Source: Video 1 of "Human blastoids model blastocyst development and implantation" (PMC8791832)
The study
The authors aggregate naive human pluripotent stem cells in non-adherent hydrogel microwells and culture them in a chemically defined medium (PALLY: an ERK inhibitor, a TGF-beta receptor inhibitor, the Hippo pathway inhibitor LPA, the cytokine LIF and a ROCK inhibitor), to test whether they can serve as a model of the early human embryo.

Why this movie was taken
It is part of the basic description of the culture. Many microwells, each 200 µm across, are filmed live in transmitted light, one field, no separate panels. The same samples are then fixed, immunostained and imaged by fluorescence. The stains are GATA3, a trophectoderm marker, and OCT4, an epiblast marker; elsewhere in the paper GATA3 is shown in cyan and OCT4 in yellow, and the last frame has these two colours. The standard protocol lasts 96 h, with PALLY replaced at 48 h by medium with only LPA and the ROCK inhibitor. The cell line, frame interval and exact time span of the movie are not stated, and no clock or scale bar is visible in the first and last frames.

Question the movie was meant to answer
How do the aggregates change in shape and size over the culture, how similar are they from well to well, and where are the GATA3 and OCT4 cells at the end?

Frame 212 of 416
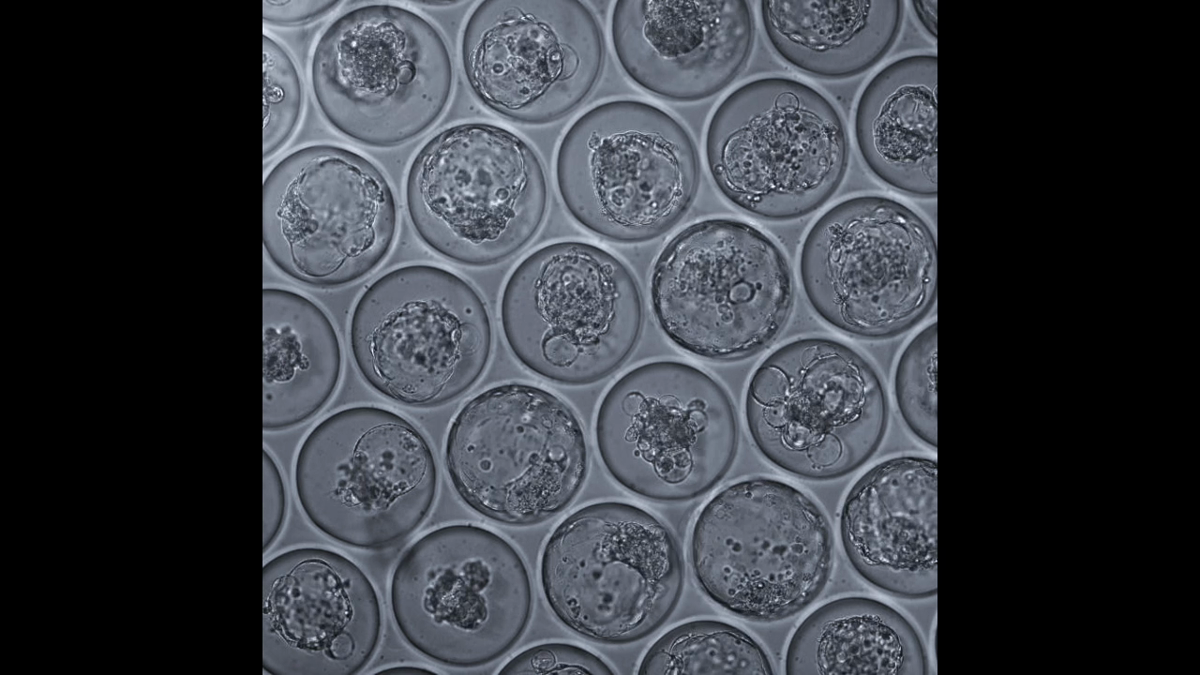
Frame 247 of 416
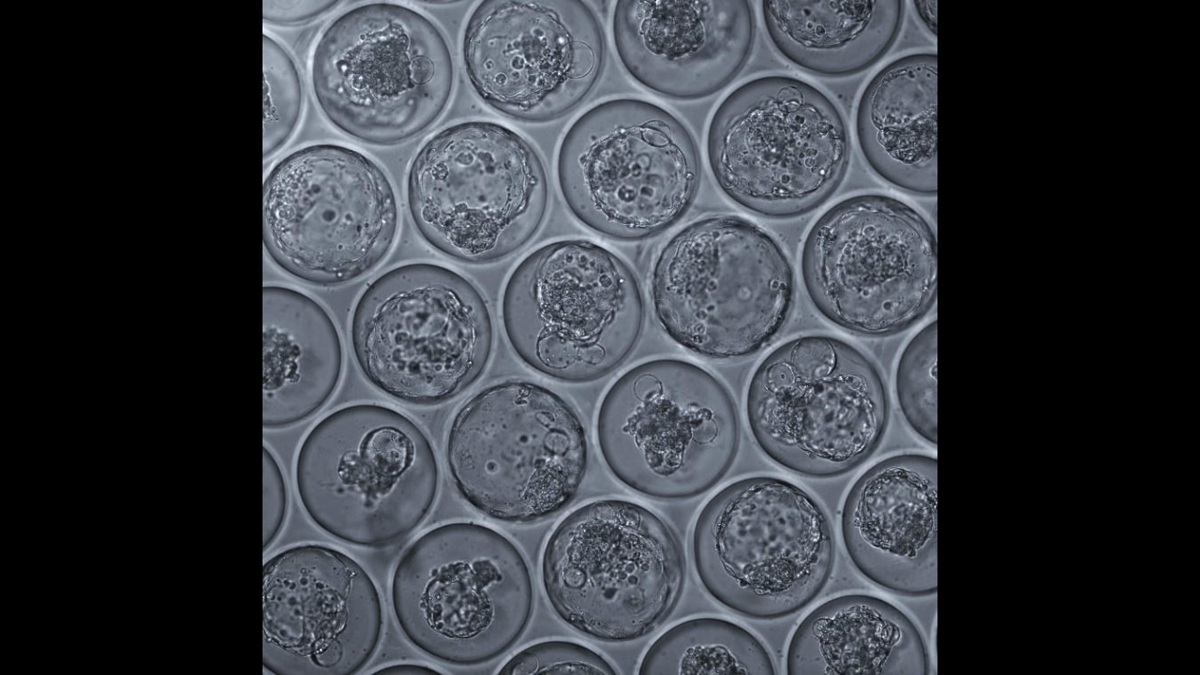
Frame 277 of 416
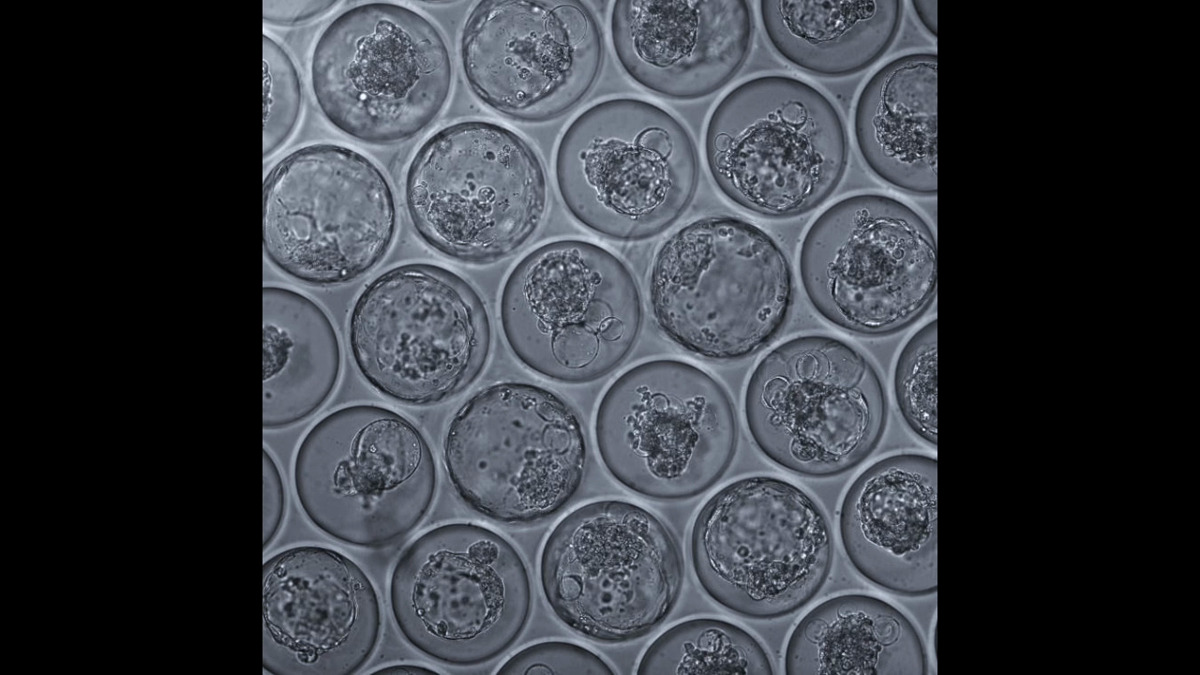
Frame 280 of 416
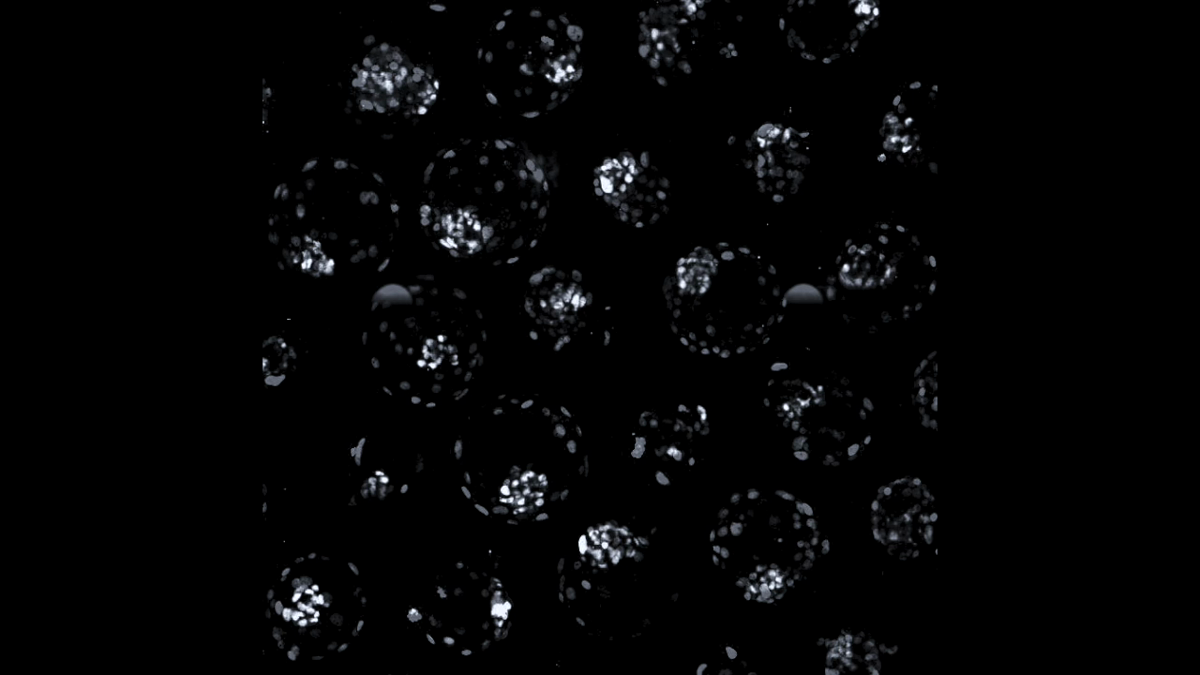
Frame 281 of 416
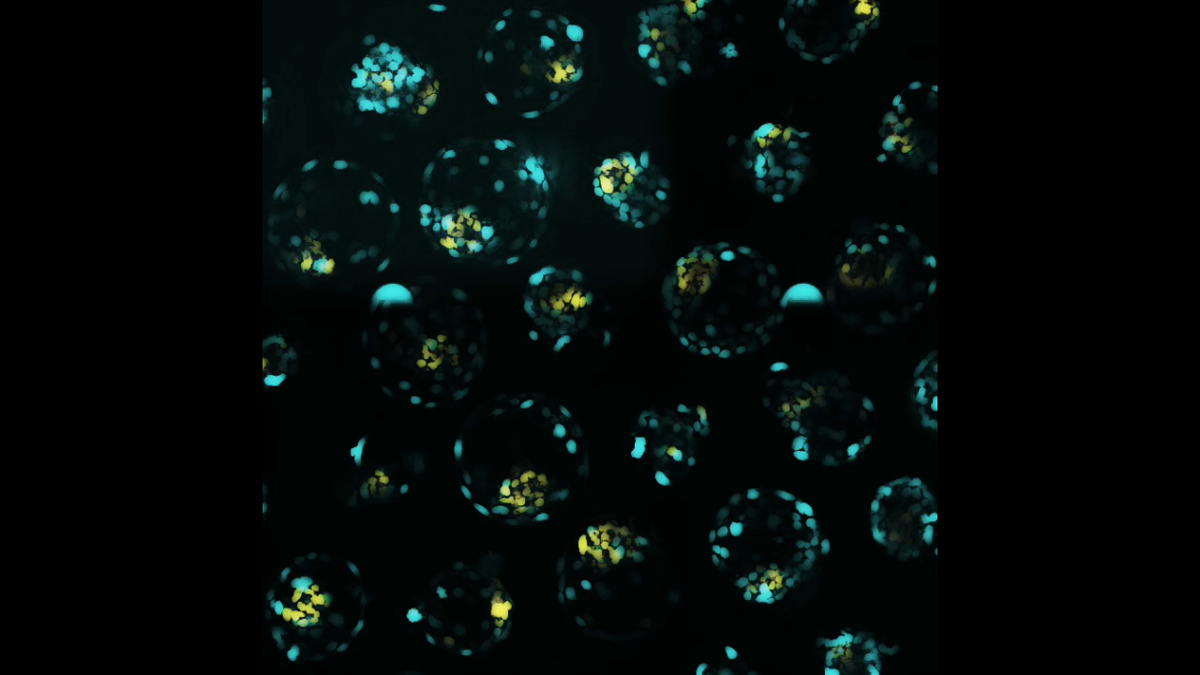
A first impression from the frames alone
The inner cluster shifts from protruding outside the round wall to lying within it. At about frames 225-249 the dense cells bulge beyond the circle traced by the cavity wall, with no clear smooth covering. By frames 265-277 the wall fills the well and the cluster lies inside its contour. At frame 281 this cluster contains OCT4 cells with GATA3 cells beside it. The OCT4 group may begin as an uncovered plug in the wall and be enclosed late, by spreading wall cells or by pressure against the hydrogel. That would differ from the embryo, where inner cells are enclosed before the cavity opens. Rotation toward the viewer could look the same.

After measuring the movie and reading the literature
Inner cell bulge disappears as embryo model swells
In one human embryo model the dense inner cell cluster sticks out of the round wall for most of the movie and ends up inside its outline while the whole structure swells and turns in its well, and the movie cannot show whether the bulging cells were bare or were covered late.

First, what failed or could not be tested. The late-enclosure idea needs proof that bulging cells were bare, and sight of cells covering them. Neither is possible in one transmitted-light plane. My own tilt explanation needed a focus step in the wall; that measure came out negative.

The first reader is right about what is visible. In the target aggregate the cluster juts about 24 µm beyond the wall circle at frames 215-250 and lies inside it from frame 265, against a reading error near 5 µm and a steady rim.

The bulge is much older than frame 225: it is there once a cavity opens on the other side, near frame 82. At frame 172, with the cavity swollen to 155 µm, it is 14 µm; after collapse to 116 µm at frame 180 it is 34 µm. So its size partly follows inflation and the first loss was reversible. The paper reports inflation cycles. The last loss was not followed by a collapse, so its reversibility is untested.

That last loss takes four distinct images. Over frames 257-267 the cluster and two other attached cells turn by about 30 degrees together, while one debris group ends nearly where it began. The cluster moves inward in projection, and blurred wall lies beyond it. The in-plane turn is seen; the tilt is inferred.

I then looked at 16 wells by eye. Five go from a dense part at or beyond the outline to inside it. A turn is visible in three of the five; in well O it is plain. In two it is absent or unclear, and one of these, P, stays within the outline after collapsing. Turning is thus not a general explanation.

The paper's fixed 60 h samples point both ways. ED Fig 6e has spaced GATA3/YAP1-positive nuclei outside the cluster. ED Fig 7b-d has OCT4, NANOG or KLF17-positive nuclei at its outer edge, with CDX2 mainly round the cavity, and Fig 3e shows few trophectoderm cells then. By 96 h, ED Fig 1m has an outer junctional border over a cluster. Patchy early cover completed later is therefore possible, but these are different samples and single sections. A later paper finds polar trophectoderm less often correctly placed with PALLY than with DMSO, which does not test it.

I keep swelling plus turning for this one aggregate at about 65%, enclosure of a bare plug at frames 257-265 at about 15%, and late completion of polar cover at some stage at about 20% as the novel reading. Live 3D imaging with membrane and GATA3 labels would decide.

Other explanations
(1) Bare or patchily covered plug enclosed at f257-265 by spreading wall cells (about 15%). FOR: thick wall seems to end at the cluster's shoulders at f225-250, cluster surface lobed; ED Fig 7b-d at 60 h show OCT4+, NANOG+ or KLF17+ nuclei at the outer edge of the cluster in section, with CDX2+ nuclei mainly around the cavity and only some at the cluster (small images); few TE cells at 60 h; well P stays enclosed. AGAINST: no spreading front seen; change in four images with a turn; smooth lower edge with thin side layers at f180-200; ED Fig 6e at 60 h has spaced GATA3+/YAP1+ nuclei on the outside of the cluster. Cover could also arise by outer cluster cells changing fate in place, with no movement. (2) Flattening of a covered cluster against the hydrogel without tilt (about 15%). FOR: tip-to-rim gap about 6 px at f257. AGAINST: the cluster ends further from the rim. (3) Focus or stage drift (about 5%). AGAINST: rim position and sharpness (7.1-8.5) and cluster detail steady.

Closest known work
PMC8791832 (source, opened): same system; inflation cycles and 60 h stainings; does not track cluster against wall. What is left as new is only the timed account of the bulge and its loss. PMC8189436 (opened, passages): trophectoderm forms an outer monolayer enclosing naive cells, then takes up fluid; different protocol, opposite order to the reader's proposal. PMC13287814 (opened, passages): correctly polar CCR7+ trophectoderm is rarer in PALLY than DMSO blastoids; compatible with imperfect polar cover, no test of late covering. PMC8963787 (opened, passages): review, no such event found. PMC9574635 (search abstract only): polar trophoblast loss in some mammals, the reverse event.

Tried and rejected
Automatic outline leaked into the well rim; values discarded. Whole-image polar correlation was low and mixed with debris; its cumulative angle (net 15 deg from f200 to f277) does not match the markers and is not used, except the break at f262-265. Focus energy as tilt test: negative. Video 2: too coarse. Judging cover from final nuclei: no depth. My first view that the source figures speak against bare cells was too strong: ED Fig 7b-d, opened at the check, speaks the other way. A sole role for rotation was dropped after the survey: 2 of 5 wells show no clear turn. Literature searches found no direct report. Could not be run: 3D membrane and GATA3 imaging; wider wells.

